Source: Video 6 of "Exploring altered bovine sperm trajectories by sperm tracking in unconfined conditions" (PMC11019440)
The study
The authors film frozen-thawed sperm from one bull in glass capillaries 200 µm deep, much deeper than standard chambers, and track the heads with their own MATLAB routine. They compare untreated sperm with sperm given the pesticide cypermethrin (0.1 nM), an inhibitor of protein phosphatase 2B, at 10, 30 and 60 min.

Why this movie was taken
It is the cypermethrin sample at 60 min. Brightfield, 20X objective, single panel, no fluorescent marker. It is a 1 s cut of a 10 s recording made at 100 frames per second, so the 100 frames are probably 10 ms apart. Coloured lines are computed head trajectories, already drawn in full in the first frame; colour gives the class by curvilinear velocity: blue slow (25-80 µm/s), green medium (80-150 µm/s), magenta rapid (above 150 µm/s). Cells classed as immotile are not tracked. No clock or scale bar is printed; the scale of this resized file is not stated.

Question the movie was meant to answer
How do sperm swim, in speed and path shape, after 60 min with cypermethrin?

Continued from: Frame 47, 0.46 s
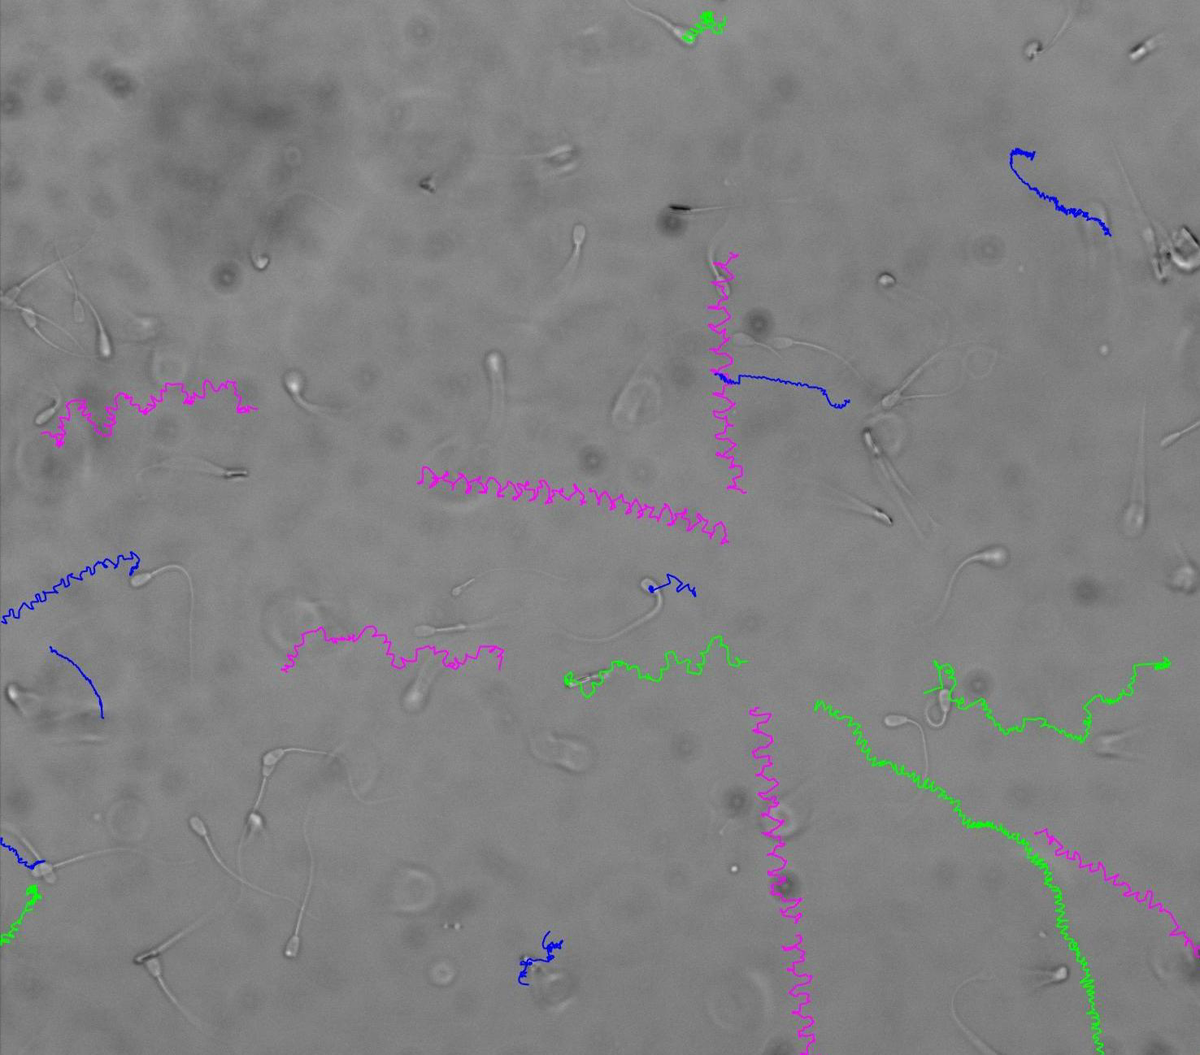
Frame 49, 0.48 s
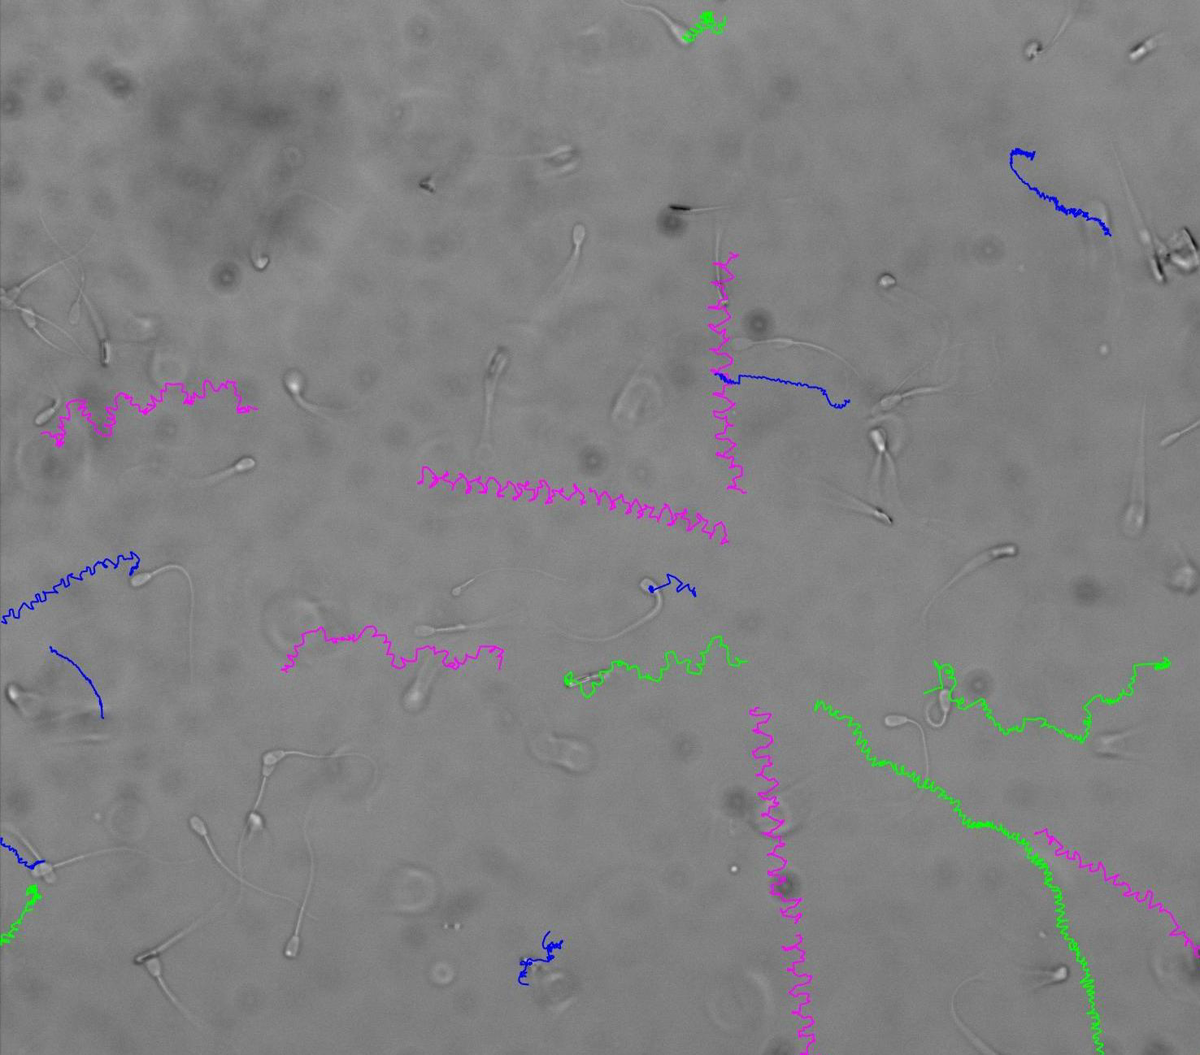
The swimming sperm keep rolling out of step with each other, and over these 20 ms several make about a quarter turn. The central sperm goes from broad face to narrow, as do the upper-left one and the sperm advancing headfirst at centre-right. A quarter turn in 20 ms fits the roughly 12 rolls per second estimated earlier.

The mid-left sperm does the opposite, and faster: it is edge-on at 0.46 s and broad by 0.47 s, while its head tilts and the tail nearest it swings to the other side. The roll is therefore probably uneven within a beat in this cell, reviving the quick flip I had played down, though a partly turned head can already look broad.

In the joined pair at lower left, the far tail shifts its bend while the neck and heads stay put, so some axonemal dynein is still working without moving the cell. The hooked sperm beside the slow track at far left holds its curve, with no beat visible.

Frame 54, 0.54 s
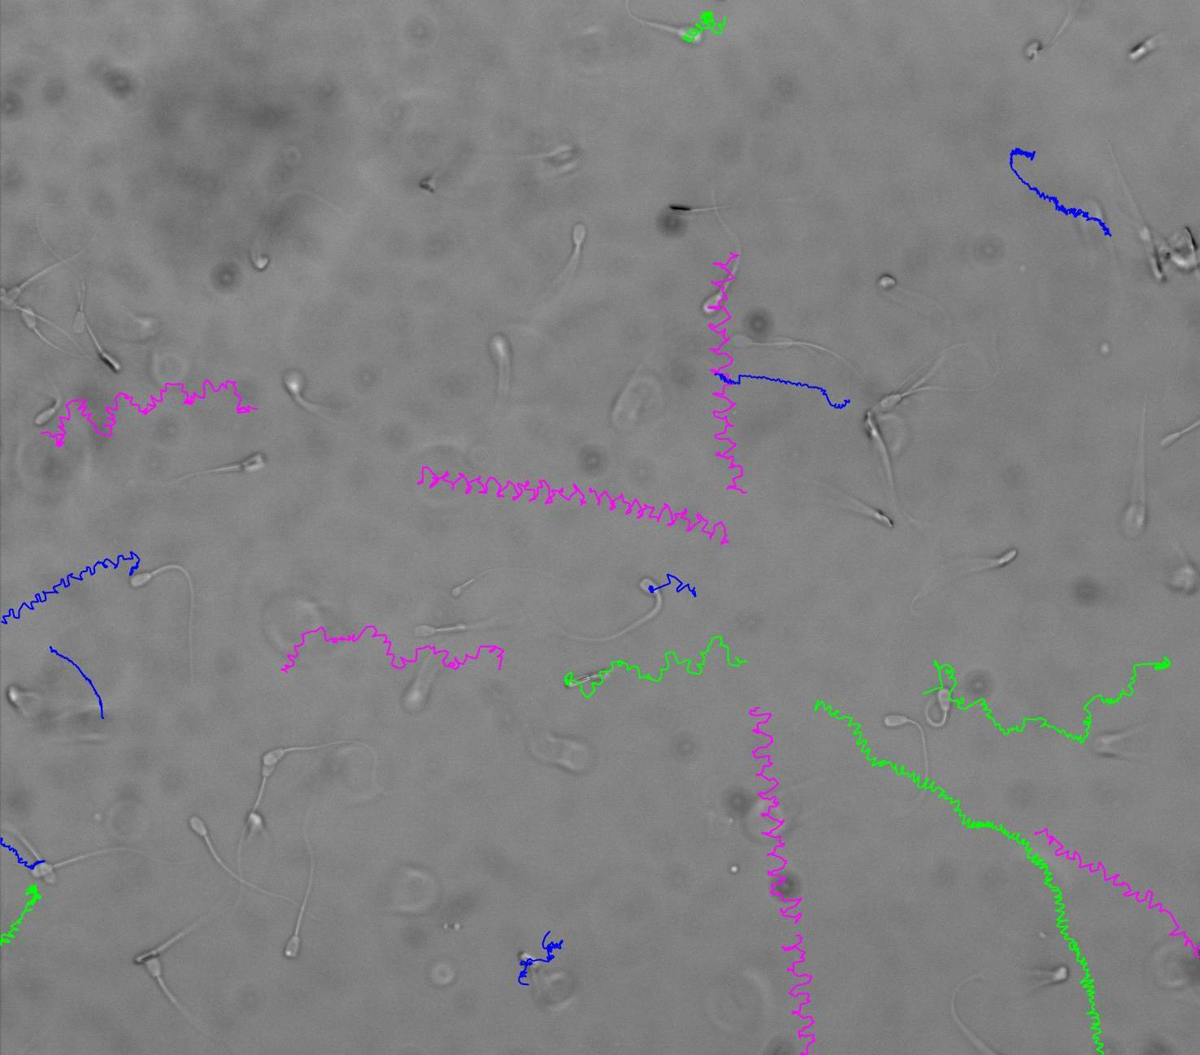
The swimming sperm keep rolling as their flagella beat, and the mid-left cell shows how unevenly a turn can be divided. It is edge-on at 0.49 s and again at 0.54 s, with a broad face between. Its previous edge-on view was at 0.46 s, so the half turns take roughly 30 and 50 ms. Together they make about 12 rolls per second, as in the central sperm. The inequality could mean an uneven roll or a tilt of the head out of the focal plane, but it is within reach of the 10 ms frame spacing, and rocking would look similar.

The upper-left sperm goes edge, face, edge in about 60 ms as its head swings sideways, so it rolls more slowly. The sperm on the vertical rapid track swings across its path with a strongly bent tail and little forward gain.

In the pair right of centre, the lower cell pivots again as its tail sweeps, while the upper cell keeps travelling and comes up beside the joined group. The hooked far-left cell still holds its bend, so its motor seems inactive or locked.

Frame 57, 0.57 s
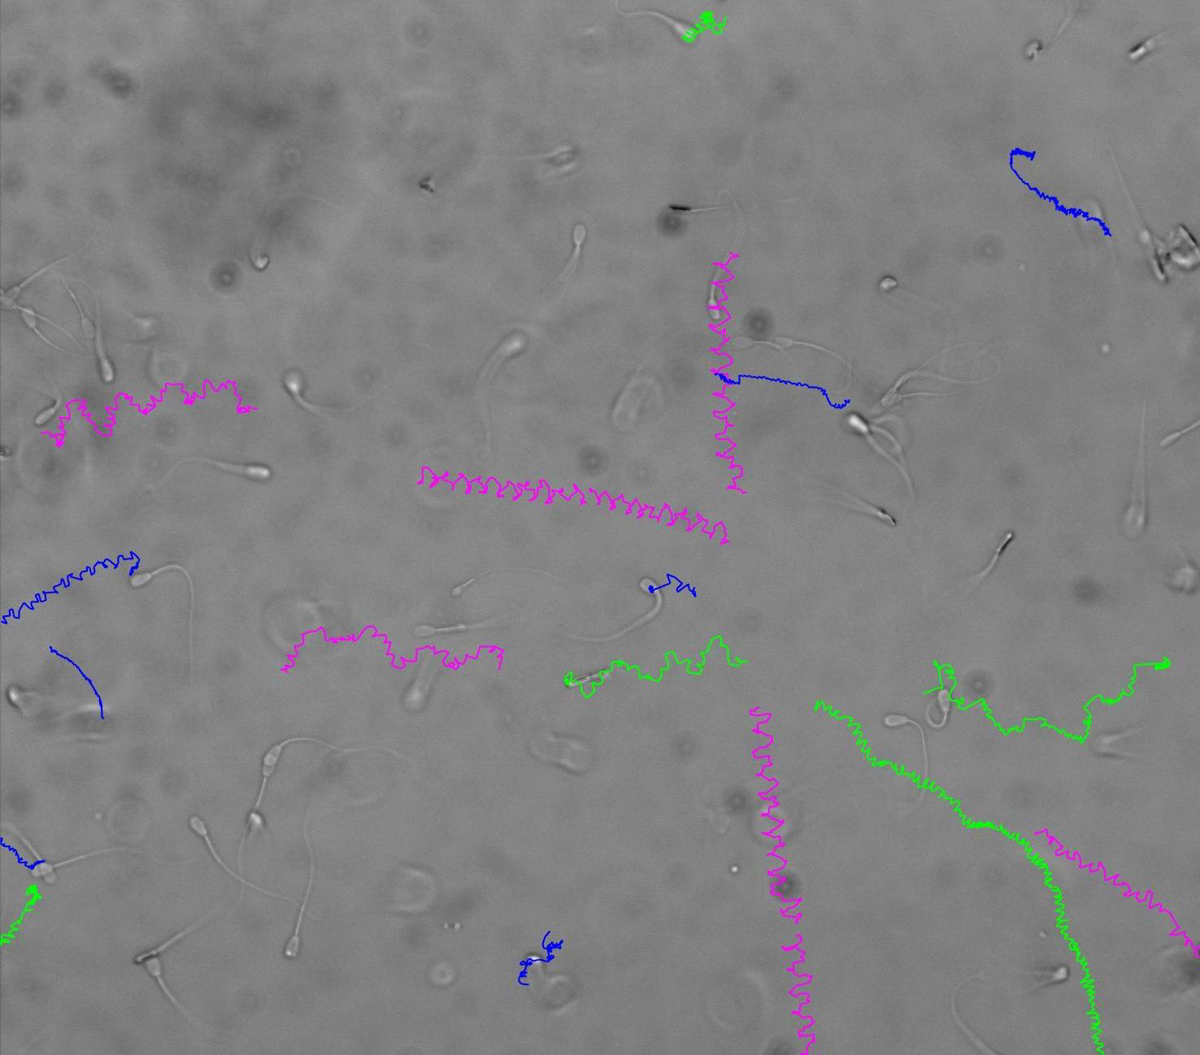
Swimming sperm swing their heads from one side of their course to the other as their flagella beat. The central sperm is broad and upright at 0.54 s, narrow and tilted sharply at 0.56 s, and broad again at 0.57 s, close to its earlier 40 ms half-turn rhythm. The sperm on the vertical rapid track turns edge-on at 0.56 s while its tail bows to the other side, with almost no forward gain. The mid-left head tips the other way as its tail curve reverses.

The upper sperm of the pair right of centre is now alongside the joined group. Its head swings and turns from edge to broad face beside the group's own smaller head, which stays put while its tails re-bend. The two look like one cluster here, but they are a passing swimmer and a stationary group.

Several cells change most between 0.55 and 0.56 s. Independent flagella need not agree like this, so a missing frame is possible and I would not read a swing speed from that step.

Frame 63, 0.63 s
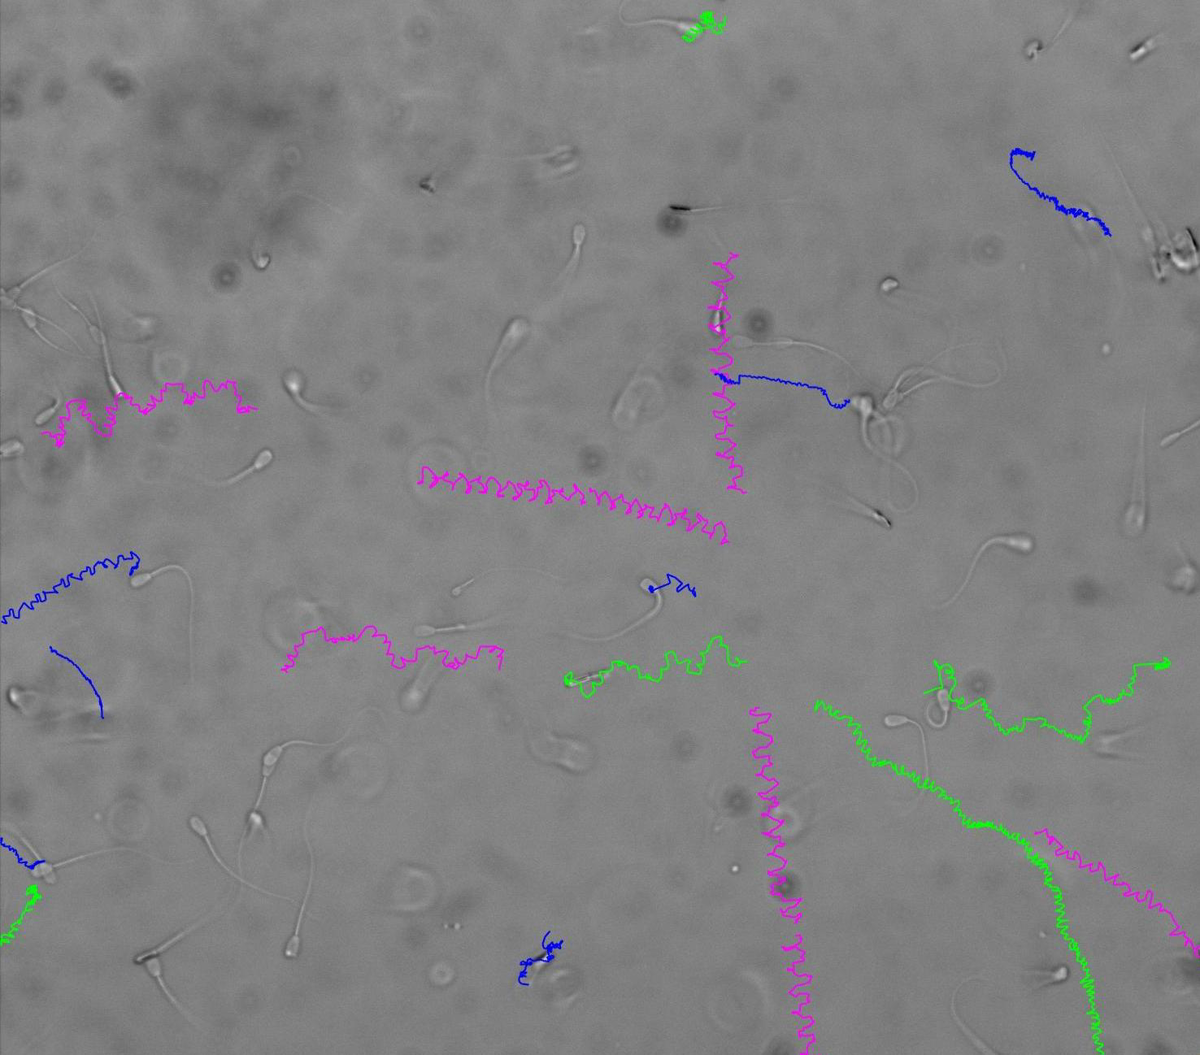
Swimming sperm keep turning about half a roll every 40 ms, and this window weakens my case for lopsided half turns. The mid-left cell is edge-on at 0.58 and 0.62 s with a broad face between, so its last two half turns are nearly equal. Its 30 and 50 ms values may largely reflect 10 ms sampling, though its rate still averages about 12 rolls per second. The sperm at centre-right also goes edge to edge in 40 ms (0.57 to 0.61 s), then swings its head well to one side as its tail takes an S shape, as expected when a bend travels along it.

The sperm on the vertical rapid track now gains visible ground, so progress probably varies within and between swings.

The free sperm passing the joined group right of centre advances more than half a head length, its head sliding past the group's head and toward the end of the slow track as its tail re-bends. At its speed it is unlikely to be the cell that made that slow path. The group's own head stays where it was. The lower-left pair's far tail whips while both heads keep their places.

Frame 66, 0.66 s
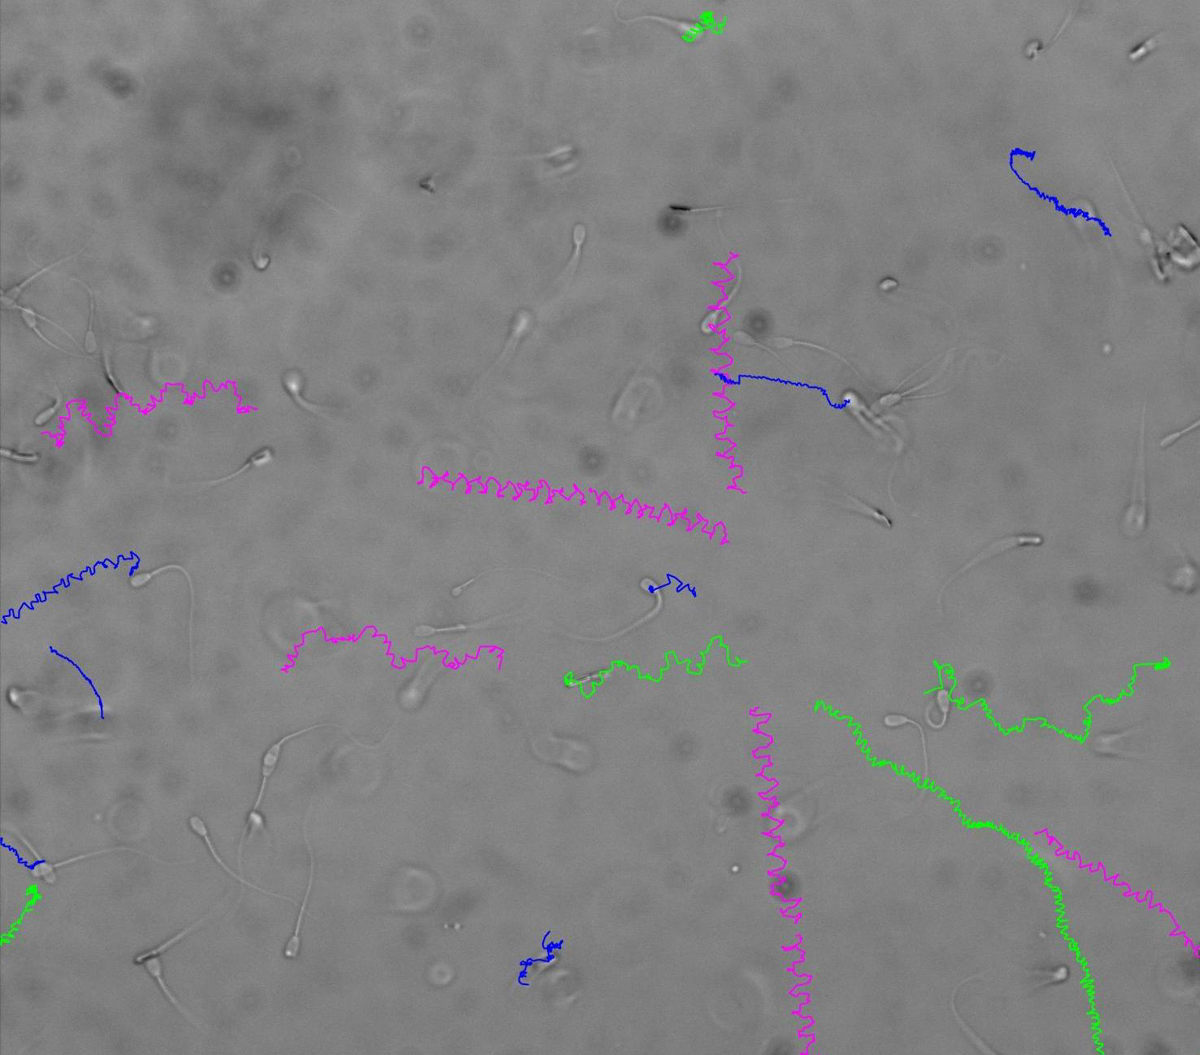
The beating sperm keep rolling at much the same pace. The mid-left cell is edge-on at 0.65 s, about 30 ms after its last edge-on view, while the centre-right cell takes about 50 ms (0.61 to 0.66 s). Such differences between cells and half turns are close to the 10 ms sampling limit. The sperm on the vertical rapid track goes from edge to face as its head swings off to one side and its tail bows to the other. At the left edge, another cell advances into view headfirst and turns edge-on at 0.66 s.

The joined pair at lower left shows how the motor works: a bend in the far tail moves away from the head, with a trough forming behind it, as expected when dynein sliding is switched on progressively along the axoneme. The heads keep their places, so that wave produces no travel.

Right of centre, the free sperm's head swings across the end of the slow track as it works past the joined group. The overlap is a crossing of that path, not evidence that the sperm made it, and the group's own head has not moved.

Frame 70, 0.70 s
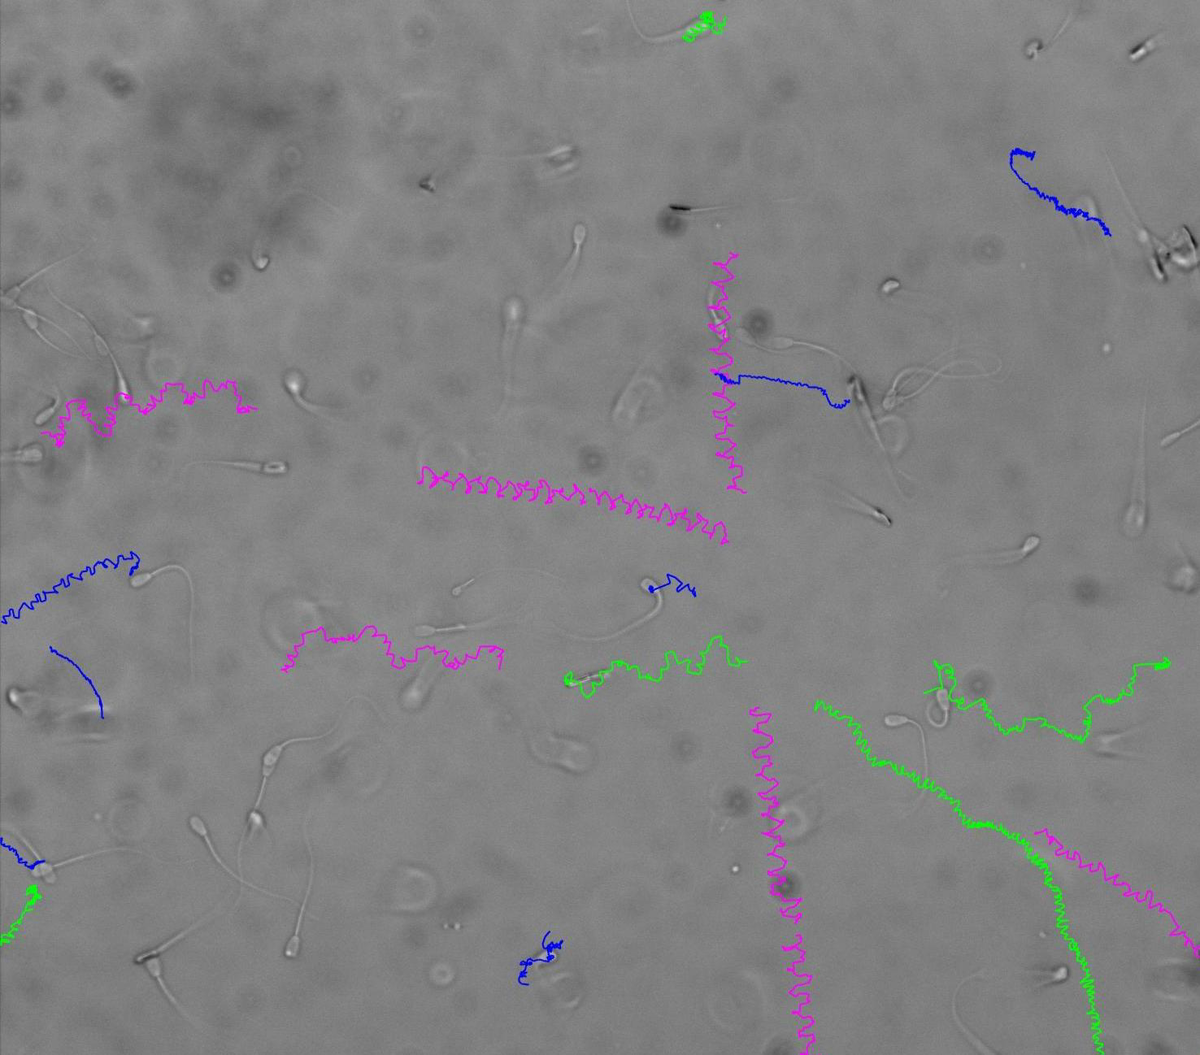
Right of centre, the free sperm keeps moving past the joined group. Its head is broad beside the slow track's end at 0.66 s, swings upright and turns edge-on by 0.70 s, while the bend in its tail runs toward the tip and the tail straightens behind it. In the stationary group, flagella also produce travelling bends, but without moving their cells: the head pivots slightly and two crossing tail strands open into a loop. These are probably two flagella working partly against each other, though one curled tail is possible.

The sperm on the vertical rapid track goes from broad to edge-on at 0.68 s and begins to broaden again, its head tilting the other way as it starts the return swing. The mid-left cell advances as its tail straightens. At the top, a sperm on a compact medium-class track re-bends its tail with little head travel, another reminder that curvilinear velocity is not progress.

